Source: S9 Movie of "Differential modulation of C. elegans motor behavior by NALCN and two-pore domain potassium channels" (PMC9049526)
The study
The authors use genetics and behavioural tests in the nematode C. elegans to ask what two-pore domain potassium (K2P, "leak") channels and the sodium leak channel NALCN do in movement. They used CRISPR/Cas9 to make presumptive loss-of-function (lf) mutations in K2P genes expressed in neurons of the motor circuit, and examined body curvature and forward and backward locomotion.

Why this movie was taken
It is part of the basic description of the single mutants and shows an unc-58(lf) worm filmed for forward movement; unc-58 encodes a K2P channel. In the paper's assays, young adults on agar plates with a thin bacterial lawn were touched gently on the tail with a worm pick to trigger forward locomotion; whether the touch itself is in the clip is not stated. Single panel, plain light, no fluorescent marker, no printed label, clock or scale bar; frame interval and scale are not given. Wild type is in a separate movie.

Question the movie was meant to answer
What are the body posture and forward crawling of a worm lacking unc-58 function like?

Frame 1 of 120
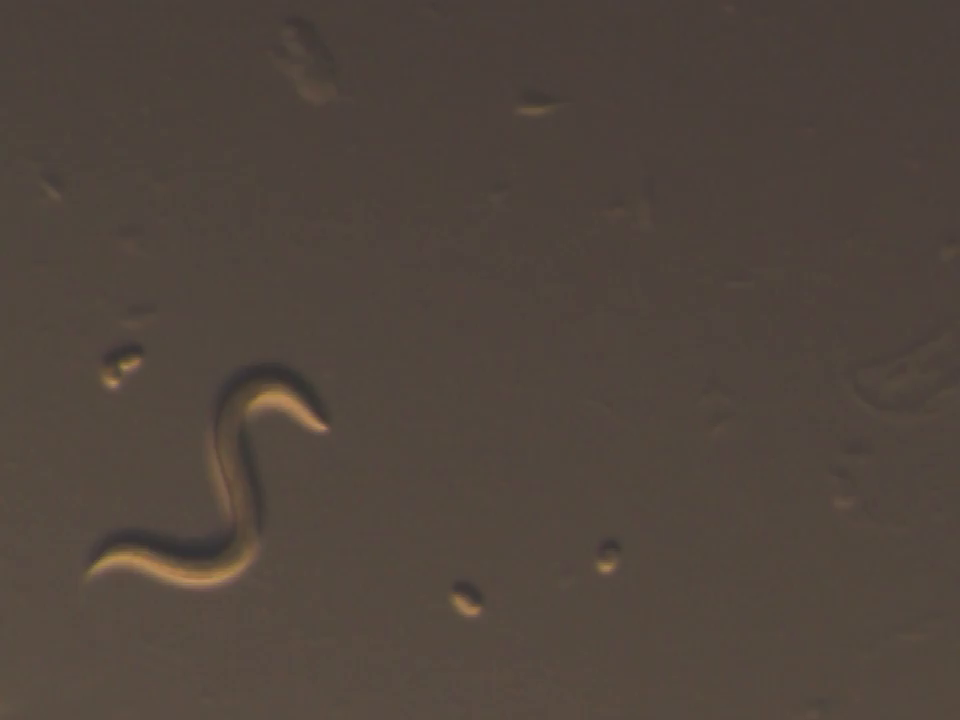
The worm's motor circuit is holding a pattern of alternating dorsal and ventral contraction along the body: a deep bend behind the presumed head, an opposite bend at mid-body and a shallower one toward the tail. I take the finely tapering, whip-like end as the tail and the blunter end as the head; the direction of travel should test this.

In C. elegans generally, cholinergic motor neurons excite body-wall muscle on one side while GABAergic neurons relax the opposite side. For forward crawling, AVB interneurons and B-type motor neurons, aided by stretch feedback, pass bends from head to tail, and the worm, lying on its side, pushes against the agar. Leak channels set how easily these cells fire: most K2P channels let potassium out and hold cells negative, whereas NALCN admits sodium. UNC-58 is less straightforward, because work on its gain-of-function mutants suggests it can pass sodium, so its loss need not make cells more excitable.

The experiment asks whether the circuit still makes normal bends and waves without UNC-58. This posture is smoothly sinusoidal, neither coiled nor limp, so both muscle sides can evidently contract in alternation. One frame cannot show whether the wave is travelling, and judging bend depth needs the wild-type movie.

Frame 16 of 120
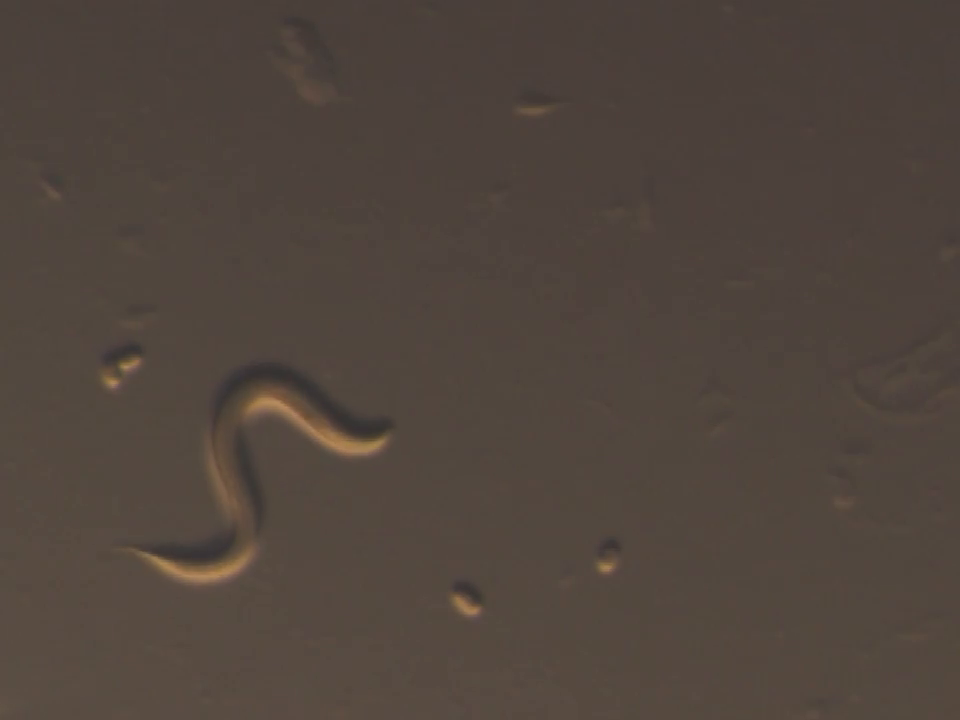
The worm starts this clip already able to crawl forward: the picture is unchanged through frame 8, and from frame 9 its blunt end advances by roughly a seventh of a body length while the whip-like tail is drawn in behind. This confirms the head-tail assignment. The first eight frames are probably one held picture, so they do not show a worm waiting and then deciding to move. No pick is visible, so what started the run is unknown.

The two large bends stay fixed on the agar while the body slides through them, so each bend is passing backward along the worm. Successive muscle segments must therefore be contracting and relaxing in turn, and with little slip the wave becomes forward thrust. The head straightens by about frame 11 and then curls the opposite way, the first change of bending side in the clip, while the shallow tail bend has run off the rear. Head motor neurons probably set the new bend, with B-type neurons passing it on under AVB drive.

So losing UNC-58 function has not abolished propagation of a forward wave here; speed and bend depth still need the wild-type comparison.

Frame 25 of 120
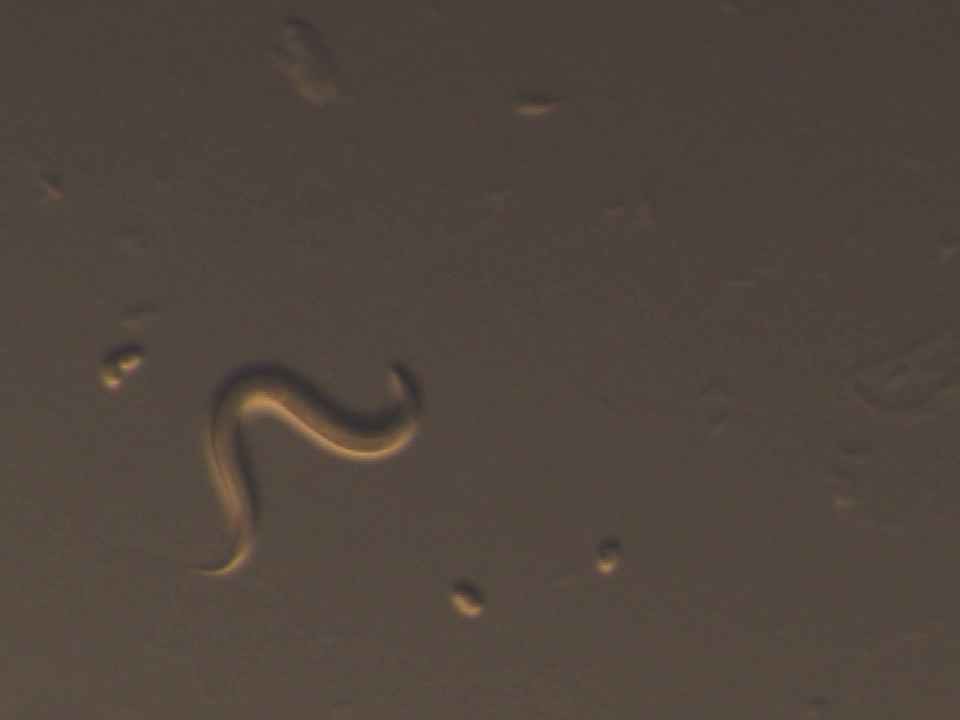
The worm keeps crawling forward at a fairly steady pace, advancing about another sixth of its length. The large bend now at mid-body stays put on the agar while tissue slides through it, and the rear bend has almost run out at the tail, which follows the path of the body ahead. The contraction wave is therefore still reaching the last muscle segments, with little slip.

The new activity is at the front. The head keeps curling to the same side as before, and its tip has become a tight hook, tilted slightly back toward the body. Head and neck muscles on the inner side must be shortening more than those opposite, probably because head motor neurons are still driving that side before switching. If B-type neurons copy this bend backward, the body should follow it into a deep bend; if the tip soon flips back, it was only head searching. A single hook is not evidence of an UNC-58 defect.

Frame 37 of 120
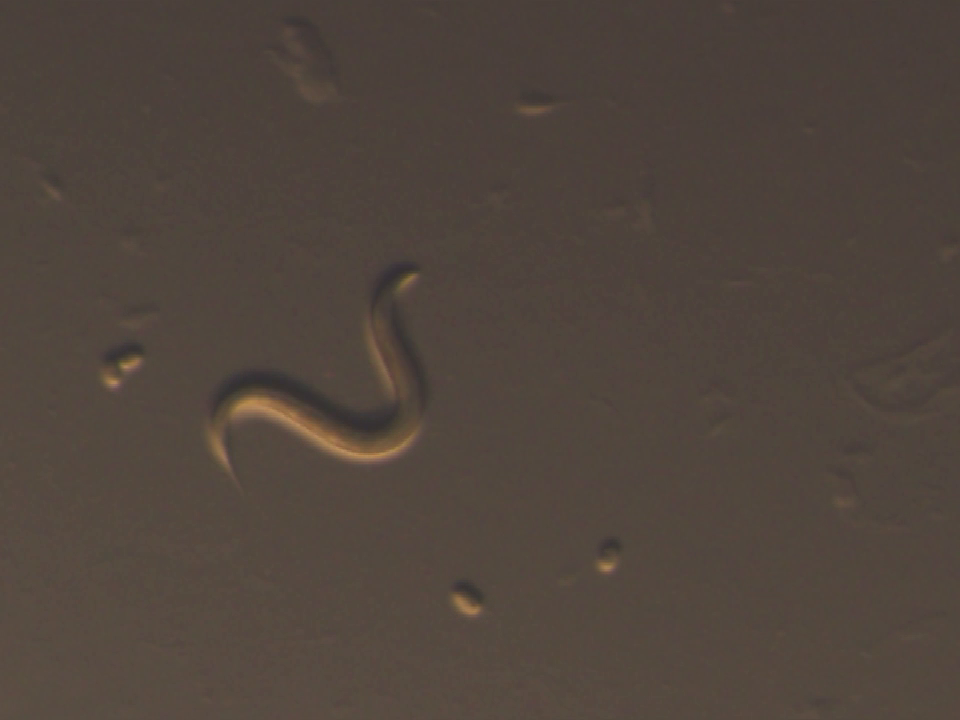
The worm turns its head hook into a true body bend and then starts the next half-wave. Through about frame 31 the head straightens and pushes forward while the neck follows through the same deep curve, so the hook was the leading edge of a propagating bend, not just head searching. The head tip then begins to swing to the other side, and by frame 37 it is clearly hooked opposite to before, about 20 frames after its previous change of side near frame 11.

Head motor neurons have therefore probably switched their drive between dorsal and ventral muscle, perhaps prompted by stretch feedback, while B-type neurons hand the older bend backward. The bends again stay nearly fixed on the agar as the body slides through, advancing between a fifth and a quarter of its length at a similar pace. The deep bend that lay at mid-body at the start leaves at the tail tip by about frame 31, and the next, opposite deep one is now reaching the tail.

Without UNC-58 function, the circuit can thus still alternate sides and propagate each bend; whether this bend is unusually deep needs wild type.

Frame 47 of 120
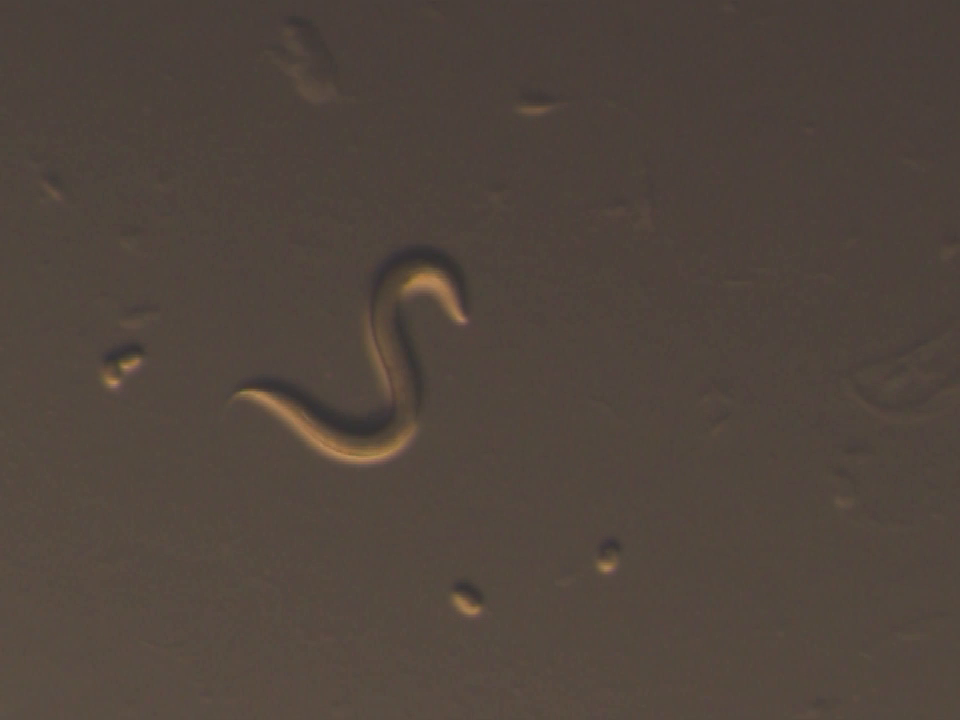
The worm builds its newly started half-wave into a full bend, completing the switch between dorsal and ventral drive that began in the last interval. The head keeps curving to the new side as it moves forward, and the neck follows through the same arc, so by frame 47 the small hook has become a broad bend with the head pointing back past the turn. Motor neurons in the neck and anterior body are therefore probably taking up the bend from the head, exciting muscle on its inner side while the outer side relaxes.

The older, opposite bend stays fixed on the agar and now lies near mid-body, while the deep rear bend has almost run off the tail as the tip is drawn around it. The worm advances about another sixth to a fifth of its length without pausing.

The two successive opposite bends are both deep, which argues against strong one-sided muscle drive without UNC-58 function. Whether both are deeper than normal still needs wild type.

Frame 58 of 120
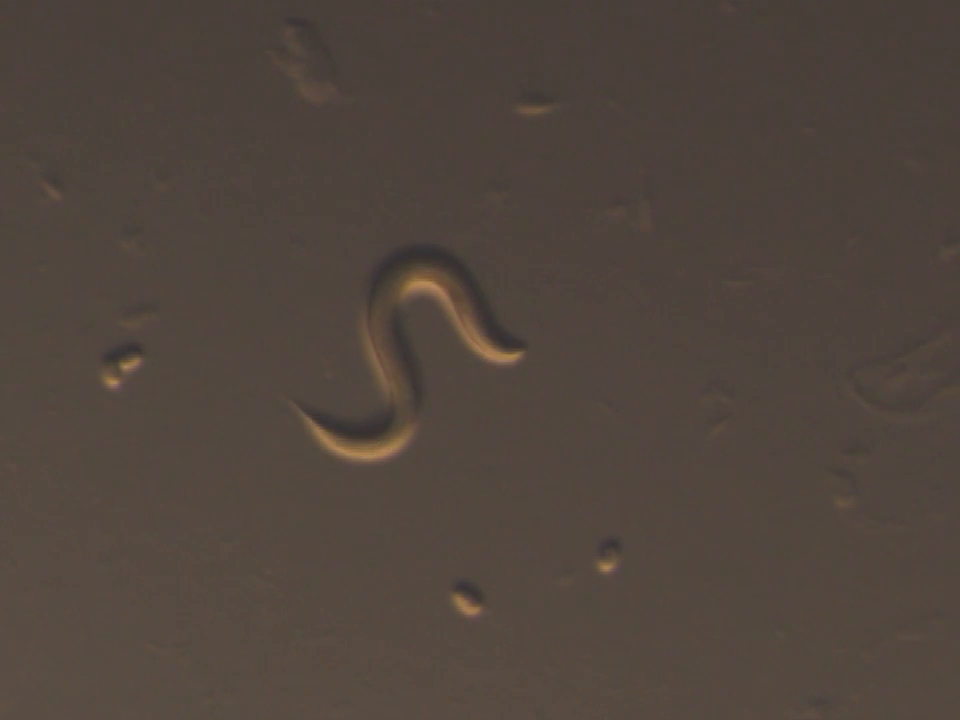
The worm switches its head muscle drive again, starting another half-wave while the previous one travels back. The head first straightens as it pushes forward, the tip begins to swing to the other side around frames 53-54, and by frame 58 it is clearly hooked opposite to the bend behind it. Earlier switches came near frame 11 and in the low thirties, so the head alternates roughly every 20-22 frames, which suggests that the head circuit can still oscillate without UNC-58. Only three switches are visible so far and the frame interval is unknown, so this does not give a reliable frequency.

The bend made in the last interval now lies in the anterior body, fixed on the agar as tissue slides through it. The older opposite bend has become the posterior bend, and the tail has uncurled and is entering it. The worm advances about a seventh of its length, perhaps slightly slower than before, so posterior muscles still follow the wave with little slip.

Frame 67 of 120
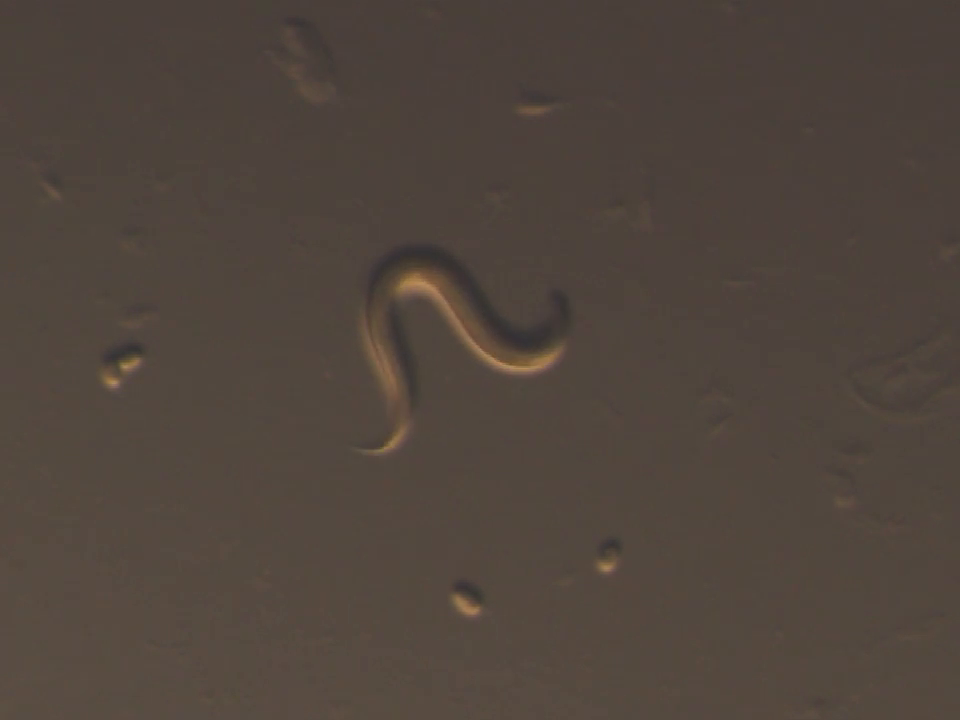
The worm deepens its new half-wave: muscle on the inner side of the head and neck keeps shortening, so the head sweeps through a smooth arc until its tip points slightly back toward the body. It bends to the same side, and in much the same hooked posture, as at frame 25, about 42 frames earlier. That fits a full cycle of two roughly 20-frame half-waves and suggests the deep head turn is a repeated phase of the rhythm rather than random searching.

The opposite bend stays fixed on the agar and has passed into mid-body, while the rear bend shrinks to a small hook at the tail as the tip follows the curve. Posterior muscles thus still carry the wave to its end. The worm advances about a sixth of its length, at least as fast as before, so the earlier slight slowing did not persist. Without UNC-58, the motor circuit probably still couples head oscillation to body propagation.

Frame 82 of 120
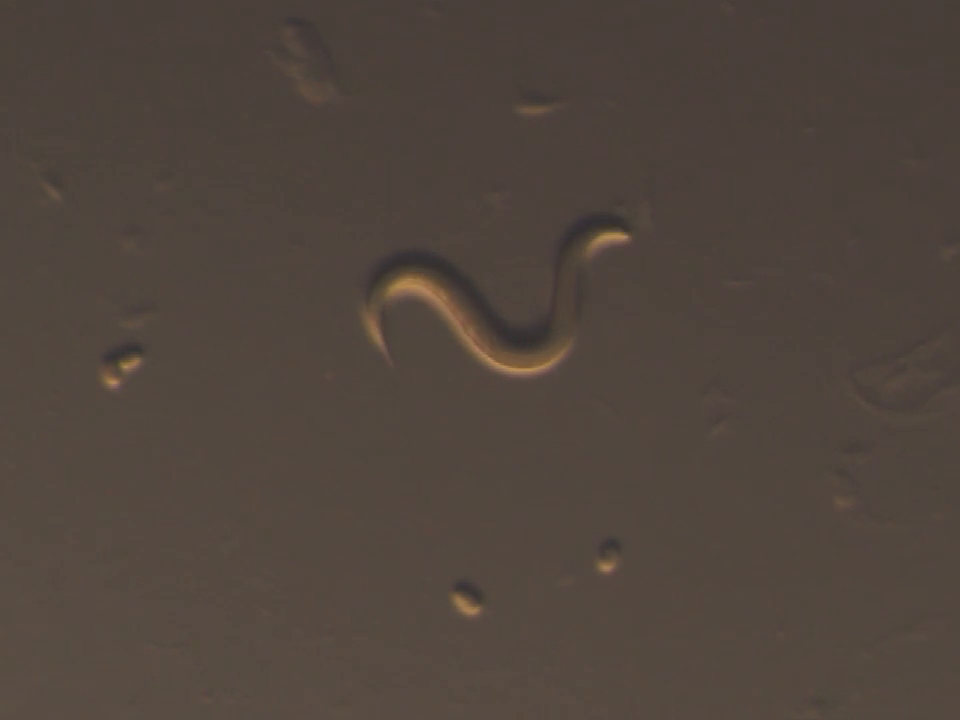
The worm flips its head drive for the fourth time in this clip and starts the next half-wave. Muscle on the inner side of the head hook probably relaxes first, because through about frame 75 the head opens and pushes forward nearly straight. The tip then turns the other way around frames 75-77, and by frame 82 the head and upper neck are clearly bent opposite to the bend behind them. Earlier switches began near frame 11, in the low thirties and around frames 53-54, so the spacing of about 20-23 frames is holding, which strengthens the case for a steady head oscillation without UNC-58.

The tip's slight backward tilt opens out, but the bend it started keeps roughly its depth as it passes into the body, turning the body axis by about 130-135 degrees. Muscle behind the head is therefore repeating most of the head's bend rather than damping it, as expected if B-type neurons relay it. That bend, now anterior to mid-body, and the older posterior one stay fixed on the agar. The tail hook vanishes by about frame 75 as the tail is drawn along the posterior bend. The worm advances between a fifth and a quarter of its length, at a similar pace to before.

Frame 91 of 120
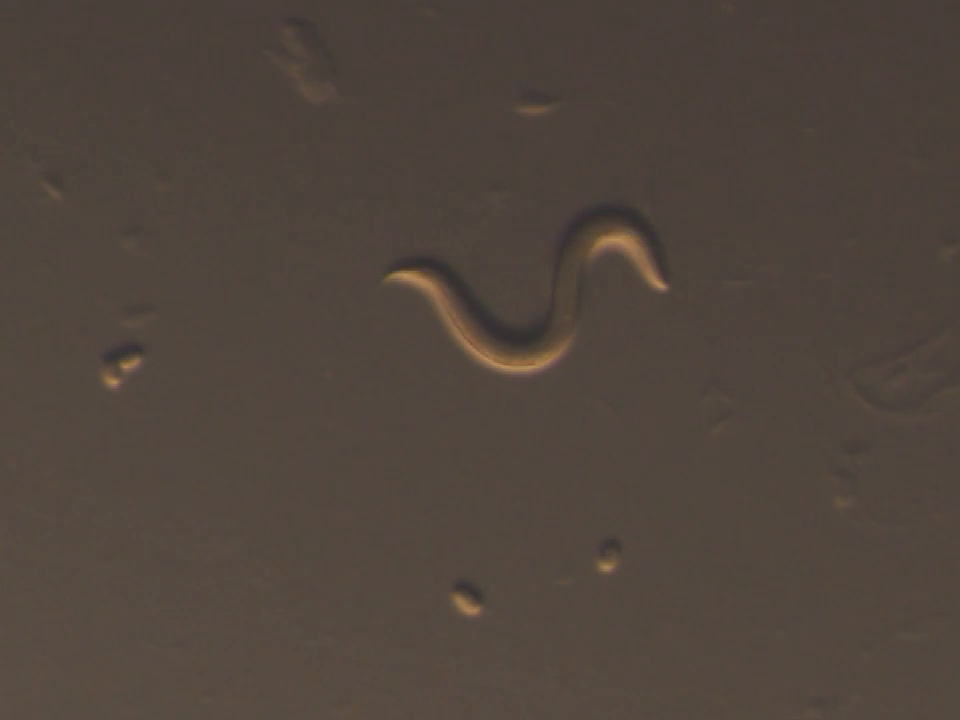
The worm turns its latest head switch into a full anterior half-wave. From frame 82 to 87 the head curls steadily toward the new side; after that it mostly pushes forward while the neck follows the same arc, so by frame 91 a broad bend lies behind a fairly straight head tip. Curvature is thus moving from head into neck, probably because head motor neurons started the bend and anterior B-type neurons are now exciting muscle on its inner side. The straighter tip may mean inner-side muscle is already relaxing, but it has not yet turned the other way.

The older opposite bend stays fixed on the agar and now sits near mid-body. The tail slides around the posterior bend, which is reduced to a small terminal hook, so the last muscle segments still follow the wave. The worm advances about a sixth of its length.

This posture resembles frame 47, some 44 frames earlier, so the opposite phase repeats too, which supports a regular body wave without UNC-58.

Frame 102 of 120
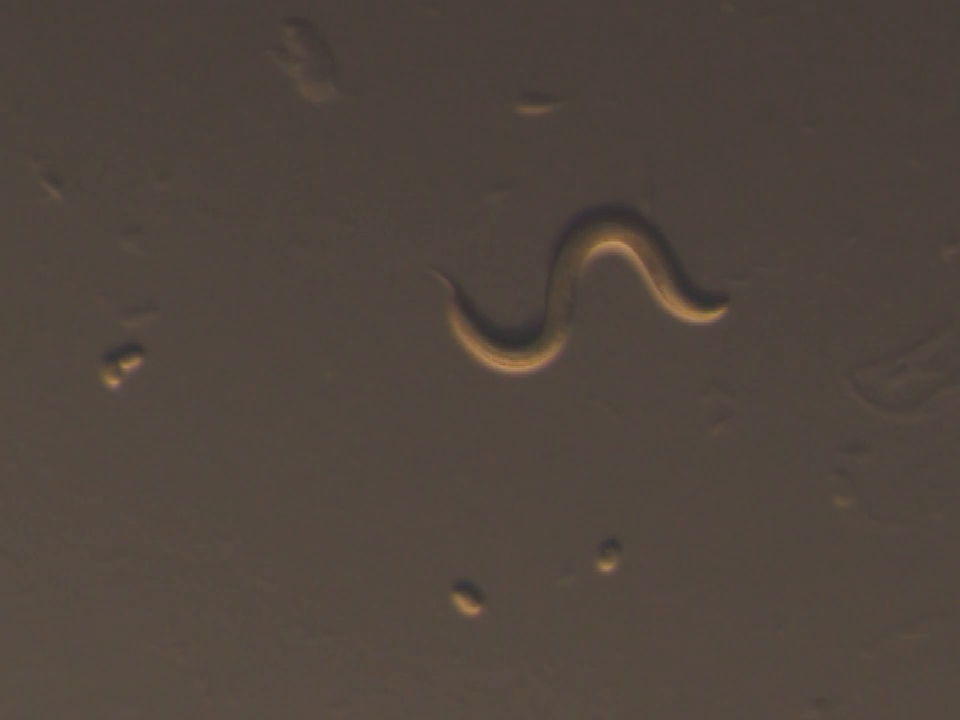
The worm switches its head drive for the fifth time in this clip, right on rhythm. The head tip stays nearly straight until about frame 95, turns to the other side by about frame 97, and by frame 102 is a distinct upturned hook opposite to the bend behind it. This supports the earlier guess that the straight tip at frame 91 reflected inner-side muscle already relaxing. Switches have now come near frame 11, in the low thirties and around 53-54, 75-77 and 95-97, so the half-cycle stays near 20-23 frames and the head rhythm runs regularly without UNC-58.

The broad bend made after the previous switch stays fixed on the agar and has passed through the anterior body toward mid-body, while the older opposite one becomes the posterior bend. B-type neurons are probably still handing these bends backward. The terminal tail hook nearly straightens as the fine tip is drawn along. The worm advances about a seventh of its length, roughly a fifth slower than over the previous interval, with little slip; the rhythm itself does not slow.

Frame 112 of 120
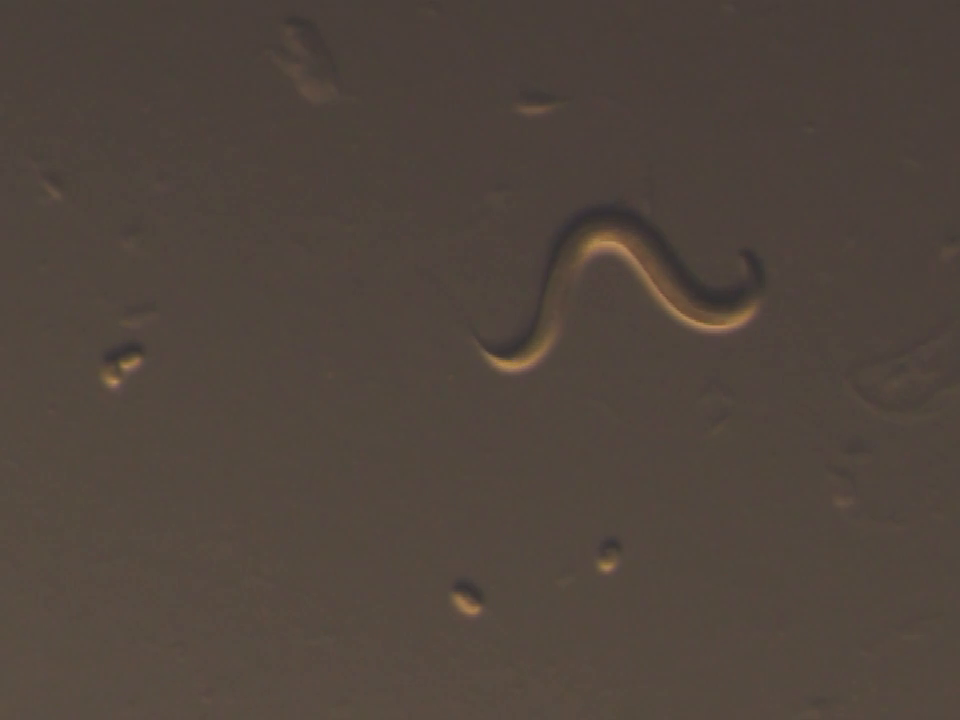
The worm deepens the half-wave it began after the fifth switch, with muscle on the inner side of the head and neck continuing to shorten. The upturned tip rises steadily as the head pushes forward, and by frame 112 it points slightly back toward the body. This is the third deep hook to the same side, after those at frames 25 and 67, so the full cycle stays near 42-45 frames.

The previous, opposite bend stays fixed on the agar and now occupies mid-body, while the older posterior bend shrinks to a short hook as the tail is drawn through it. Head and tail thus curve to the same side, about one wavelength apart, just as at frame 67. That repeated phase relation suggests B-type neurons and stretch feedback are passing the wave along at a stable lag, keeping body and head in step without UNC-58. The worm advances about a seventh of its length, recovering part of its pace with no clear slip. Its speed in this last third is still about a fifth below that early in the run, a drift too small to call fatigue.

